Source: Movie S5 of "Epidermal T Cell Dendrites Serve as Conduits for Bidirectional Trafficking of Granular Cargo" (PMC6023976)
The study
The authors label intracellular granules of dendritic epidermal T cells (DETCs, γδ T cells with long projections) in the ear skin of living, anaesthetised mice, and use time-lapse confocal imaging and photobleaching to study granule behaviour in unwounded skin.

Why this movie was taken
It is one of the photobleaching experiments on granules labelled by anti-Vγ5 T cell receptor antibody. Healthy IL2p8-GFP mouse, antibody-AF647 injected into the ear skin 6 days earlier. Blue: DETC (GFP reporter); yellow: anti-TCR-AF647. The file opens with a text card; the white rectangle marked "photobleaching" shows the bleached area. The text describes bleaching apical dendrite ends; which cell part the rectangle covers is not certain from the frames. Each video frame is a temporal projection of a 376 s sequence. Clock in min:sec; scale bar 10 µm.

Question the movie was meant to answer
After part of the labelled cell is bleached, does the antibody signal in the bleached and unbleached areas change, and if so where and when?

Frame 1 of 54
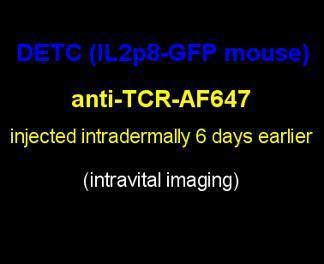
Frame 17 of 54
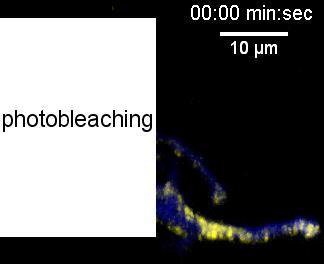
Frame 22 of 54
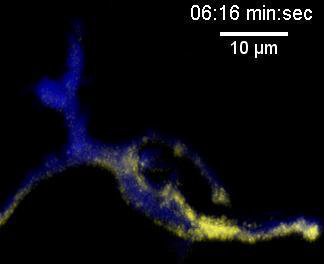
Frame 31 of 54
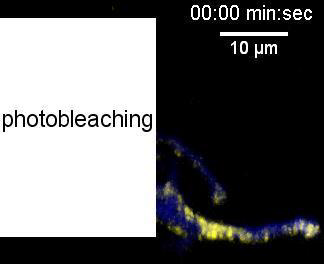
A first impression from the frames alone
One bleached dendrite regains antibody label while its sister from the same neck does not. From 06:16 to 31:20 AF647 in the branched dendrite rises about threefold at successive time points, while the inner long dendrite gains nothing despite steady GFP (measured in the notes). Both open from the same neck, which itself refills, so distance from the source or a blocked neck does not easily explain the difference. Inference: the DETC routes granules into particular dendrites, perhaps by microtubule polarity or number, or because the branched dendrite has tips that draw or hold receptor cargo. Alternatives: the long dendrite lost only about half its label, so it had a smaller deficit to refill; it could also export label as fast as it receives it, or lie at another depth.

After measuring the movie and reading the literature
Two bleached T-cell arms refill unequally
In one skin T cell, labelled granules returned over half an hour to one bleached arm but not to the measured inner part of another arm joining the same neck; this is a single pair of arms and the cause is untested.

No repeat exists: this is 1 of 1 pair of sister arms, in one cell, and the tests needed to name a cause (repeated pairs, bleach depth, raw 3D intensity, single-granule tracks, a microtubule marker) cannot be run here.

What is seen is real. After bleaching, antibody signal returns to the neck and to all three measured parts of the branched arm, which rise 3.2-3.7 fold over five frames. The inner long arm ends at 0.82 (0.61-1.01) of its first post-bleach value. At equal path distance one goes from 131 to 618, the other from 206 to 162. The long arm starts brighter and ends dimmer in 12 of 12 region choices, so a shared brightness change is excluded. The span is frames 22-26; 27-30 are the looped pre-bleach picture.

The amounts are unsafe. Images were thresholded and stretched, and unbleached signal climbs although unbleached cells in Figure S4B lose about half. Relative to the body, the branch rises 1.8-fold and the long arm falls to 0.37. Only the inner long arm is a fair test: the outer part seems unbleached and later loses GFP. In pixels matched for GFP, only the branch stem clearly rises.

Width does not explain it well. Both arms have near-equal GFP width, 2.4-2.7 versus 2.0-2.7 um, although the branch is brighter in GFP and held more label beforehand. Nor do narrow processes all lose label: the arc base and shaft do, the right dendrite does not. Ordinary variation is the best account. In Movie S6 three bleached ends in three cells recover to 0.13, 0.34 and 0.47, and Figure 5C error bars imply similar spread. Against this, all three regained label, while the long arm shows no net gain. Movie S9 offers one confounded parallel, a spur that stays at 0.1 while losing GFP. S3, S7 and S8 have no suitable pair.

The paper cites this movie for vesicles moving toward bleached dendrites within 6 minutes, and no passage read or FRAP figure opened (4, 5, S4, S5) compares sister arms. Branch-selective traffic is known in microglia; neuronal work favours wide distribution with local capture. What is left as new is a single unequal pair. Routing remains possible and untested.

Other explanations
1. Directed routing (microtubule polarity/number, tip capture), about 15%. For: shared refilling neck, matched distance, near-equal GFP width. Against: one cell; no microtubule, tip or depth marker; large variation between ends without invoking routing.

2. Export or pass-through to the out-of-frame end, about 13%. For: arc shaft loses label while its tip gains 1.6x; the outer long dendrite was unbleached at first. Against: no transit resolvable; outer loss accompanies GFP loss.

3. Focus, retraction or stack drift, about 10%. For: outer long GFP falls to 0.40, branch tip fades. Against: inner long GFP is steady at 1.03.

4. Processing plus imaging bleach as whole cause, about 5%. For: Methods use thresholding then stretching; grain rises 0.18 to 0.27; unbleached signal rises here while unbleached cells in Figure S4B lose about half. Against: order flip. It does distort the amounts.

5. Smaller deficit in the long dendrite, about 2% as whole cause. The inner part still had a 70% deficit at 06:16, but real bleach depth is unknown because that frame averages 376 s.

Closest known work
Nearest: PMC6023976 (source, opened). Same cells and label; shows that bleached dendrites refill, with wide error bars. Left as new: one side-by-side pair in which one arm shows no net gain.

PMC9674339 (opened in passages): microglia send a Rab5 endosome cloud with the centrosome into one branch at a time while lysosomes mostly stay in the soma. Same: unequal cargo among branches of an immune cell. Differs: phagocytosis, different cargo, centrosome imaged.

PMC8390833 (opened in passages): neuronal Kv4.2 is transported with low specificity and captured locally; a non-routing alternative.

PMC5201421 and PMC8901436: abstracts only, not opened.

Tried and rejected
Width as the cause: my first preference, weakened by near-equal GFP FWHM. 'All thin processes lose label': wrong, the unbleached right dendrite holds at 0.98. Common display scaling as full cause: rejected by order flip in 12 of 12 ROIs. Lateral drift: at most 1.2 px. Distance from source: matched profiles. Saturation: none in the bleached arms; unbleached tip 4-7% saturated from frame 23, so its stability is weak evidence. GFP-matched pixels: recovery only in the branch stem, against a uniform rise; not a fair match because rims are compared with a core. S7 bleaches a part not joined to a dendrite and S8 mid-bodies, so neither is a control for sister arms. Searches for branch-selective delivery in DETCs found only the source paper.

